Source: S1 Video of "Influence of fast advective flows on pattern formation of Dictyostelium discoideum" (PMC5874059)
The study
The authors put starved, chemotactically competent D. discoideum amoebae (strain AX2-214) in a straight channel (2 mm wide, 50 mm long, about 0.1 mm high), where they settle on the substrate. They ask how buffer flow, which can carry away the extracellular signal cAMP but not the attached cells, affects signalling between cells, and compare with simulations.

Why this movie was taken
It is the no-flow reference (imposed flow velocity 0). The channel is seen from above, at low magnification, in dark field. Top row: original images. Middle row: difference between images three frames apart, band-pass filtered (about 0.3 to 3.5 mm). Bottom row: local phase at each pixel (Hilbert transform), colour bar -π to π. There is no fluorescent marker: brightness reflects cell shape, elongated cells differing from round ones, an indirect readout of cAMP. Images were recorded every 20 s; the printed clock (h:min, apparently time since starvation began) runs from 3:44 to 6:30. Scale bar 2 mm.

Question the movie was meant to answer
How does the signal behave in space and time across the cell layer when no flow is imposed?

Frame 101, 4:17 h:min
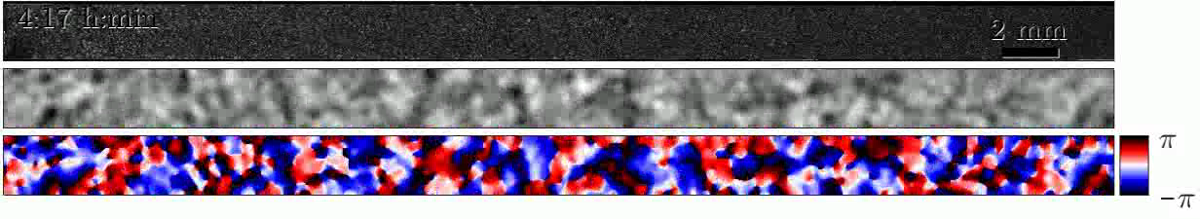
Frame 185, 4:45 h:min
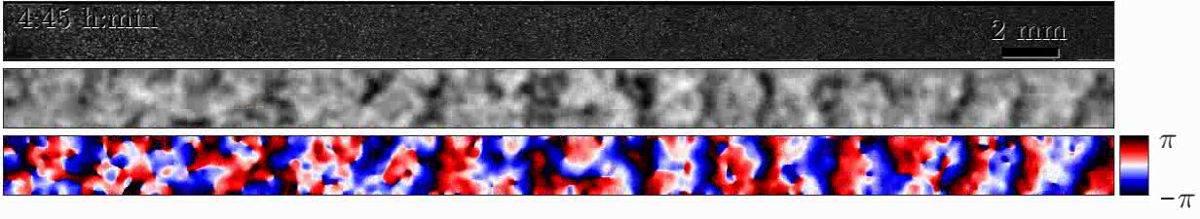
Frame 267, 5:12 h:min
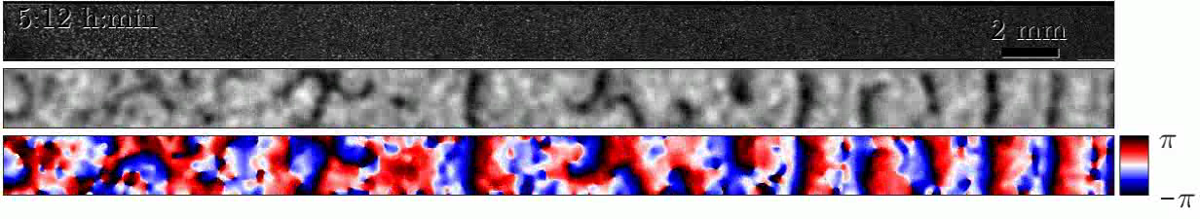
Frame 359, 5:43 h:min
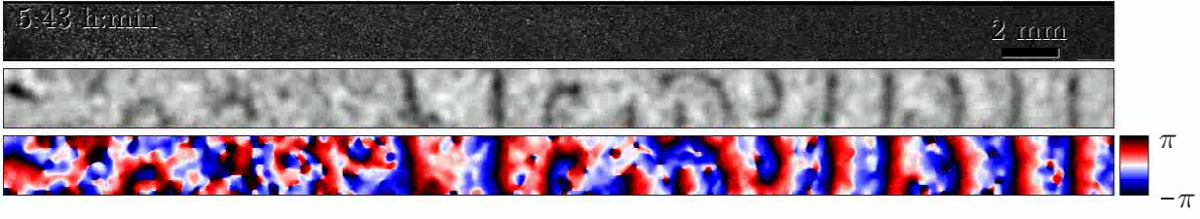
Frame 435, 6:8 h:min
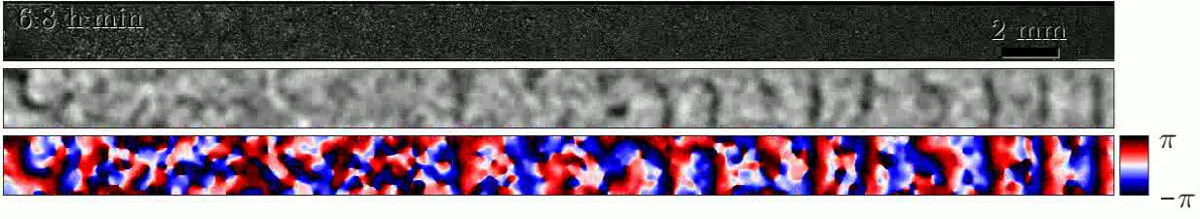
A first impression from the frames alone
The half that organises its waves first is not where cells gather first. Seen: travelling bands become clear early in the right half and stay there as long regular trains for about two hours, yet that layer is still smooth at 6:30. The left third never forms full-width trains and keeps many small arcs, but it shows clusters and dark gaps from about 5:45. Established: cells crawl toward the source of each passing wave. Inference: early, long-range wave order does not predict early gathering. Closely spaced sources may gather cells quickly because each catchment is small, whereas parallel fronts crossing a long stretch only shift the layer along the channel without a nearby point of convergence. Higher cell density at the left is an alternative; the raw layer looks slightly grainier and brighter there from the start, which could also be illumination.

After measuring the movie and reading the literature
Cells gather at spiral centres in both halves
In one channel of still buffer, all 15 lasting wave centres of starving slime-mould cells became gathering points; the left clumped first and holds twice as many centres as the longer right part, but why the left leads remains untested.

Starving Dictyostelium relay cAMP as waves and crawl toward where waves come from. The first reader saw that the half of a still channel with the tidiest wave trains was not the half that gathered first, and suggested that closely spaced sources gather cells quickly.

What is not settled comes first. There is one channel, no still replicate, no cell count and no tracking, so why the left leads is untested.

The contrast is real, with corrections. Right-hand fronts become straight (coherence up to 0.84, never above 0.48 in four left segments) and the left third is clumped by 6:30. But signalling rises together in 11 of 13 segments; only wave shape differs. Nor is the right wholly smooth: it has five faint clusters.

I located spiral cores in the filtered row and clusters in the raw row. All 15 cores of frames 300-380, 10 left and 5 right, end brighter than nearly all points away from cores. By frames 350-400, 5 of 5 right clusters and 8 of 13 left clusters lie within 0.4 mm of a core, against 0.5 and 2.4 by chance. In the left, 10 of 13 clusters match cores seen at frames 200-250, before brightening. In the right the early cores fail this test (2 of 5, p=0.15), since they still drift or vanish. In a movie where flow was stopped, the one strong source is brighter than all 65 comparison windows, though the map-wide correlation is null. Planar trains look like the far field of a few centres, with nothing near to gather around. That cells converge by chemotaxis is inferred.

Why does the left lead? All 10 left cores brighten before all 5 right cores. The left has more cores, is brighter from the start, and parts of it have shorter late periods and fade first. These run together along the channel. Late core number follows clustering more closely than brightness does (rho 0.93-0.96 against about 0.75), but early core number does not clearly beat brightness (0.82 against 0.77; 0.63 against 0.68). Core spacing fails within the left (p=0.40), and so does brightness (p=0.53). The reader's spacing idea is possible, not shown; density or stage is at least as likely.

The source paper states that spirals and targets are aggregation centres, and no figure I opened shows this movie. The nearest study, PMC10027319, ties gathering to rising frequency at spiral centres. The apparent paradox therefore reduces to a known rule, counted here in one channel. Seeding known spirals at controlled density would separate spacing from density.

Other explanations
1. Higher density at left gives both more cores and earlier gathering (0.4). For: left is brighter (up to 51 vs 38) and grainier (11.6 vs 4.5) from the start; core number correlates with brightness (0.71); strength at cores follows brightness overall (rho 0.55, p=0.03, n=15) and in the right (0.90, n=5). Against: not within the left (-0.22, p=0.53, n=10); the brightest, grainiest segment is not the most clustered; partial correlation 0.33 for brightness against 0.92 for later cores. Brightness may be illumination.
2. Left is further along in development (0.35, may share a cause with 1). For: wave power has dropped in segments 2-4 (0.32, 0.23, 0.25) by the window from frame 400, against 0.36-0.59 in segments 5-12; late periods are 4.9-5.0 min in segments 2-4 against 5.2-5.7 to their right; cores with shorter period are stronger (rho -0.61, p=0.016, n=15); all 10 left cores brighten before all 5 right ones (p=0.002). Against: periodic signalling does not begin earlier at left; core periods do not differ significantly (5.31 vs 5.42 min, p=0.24).
3. Close spacing speeds gathering (the reader's idea; 0.25 as main cause). For: strength against nearest-core distance rho -0.63 (p=0.013, n=15). Against: left alone -0.30 (p=0.40), right alone -0.87 (p=0.054, n=5); confounded with side and brightness.
4. Illumination or compression artefact (0.05). Against: clusters grow with time on independently located cores in both halves.
5. Clusters create apparent cores (0.1). Against: 10 of 13 left clusters match cores of frames 200-250, before brightening (frame 320 or later). The right half cannot exclude it by early cores, but its cores of frames 300-380 (4 of 5 clusters matched) precede brightening at 440-480.

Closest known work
Nearest: PMC10027319 (opened, passages; eLife 2023). Same: onset of collective migration goes with rising wave frequency set by spiral rotation at the signalling centre; it argues against density as driver. Differs: cAMP reporter at cell scale; the passages read do not compare core-rich with planar-train regions of one layer.
PMC5874059 (opened; source): states the centre rule, does not measure it here.
PMC6408547 (opened, passages; simulation): centres appear in denser areas with density-dependent frequency, which would favour rival 1.
PMC2699541 (opened, passages; simulation): equates spiral and target centres with aggregation centres and predicts uneven spiral density; says suitable Dictyostelium data did not exist to its knowledge.
PMC10865387, PMC6478855: abstracts only; waves from centres guide aggregation.
Left as new: only the count in this channel (15 of 15 late cores become clusters) and the mapping of core-poor planar-train stretches to late gathering. The rule is known.

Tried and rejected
Withdrawn from my first version: that core number predicts gathering two hours ahead better than brightness; early cores do not, and the later cores lead by only about 20-60 minutes. Null or adverse: source strength at frames 100-200 vs clusters (r=0.03); local singularity density at frames 200-300 vs clustering in the right (p=0.19); right cores at frames 150-250 vs clusters (p 0.21, 0.14); with a 0.25 or 0.3 threshold only 3 or 2 right clusters remain, and early right cores match none; segment period vs clustering (rho -0.44, p=0.17); core period left vs right (p=0.24); S10 map-wide (p=0.25). Threshold 0.22 was chosen after seeing off-core levels; the frames 350-400 match holds for all six thresholds from 0.15 to 0.3, though at 0.15 only 5 of 10 right peaks match. Raw coarse SD was contaminated by clock text and scale bar. Speck counts (49 vs 36) are compression-sensitive. First core list had duplicates, replaced in a check.

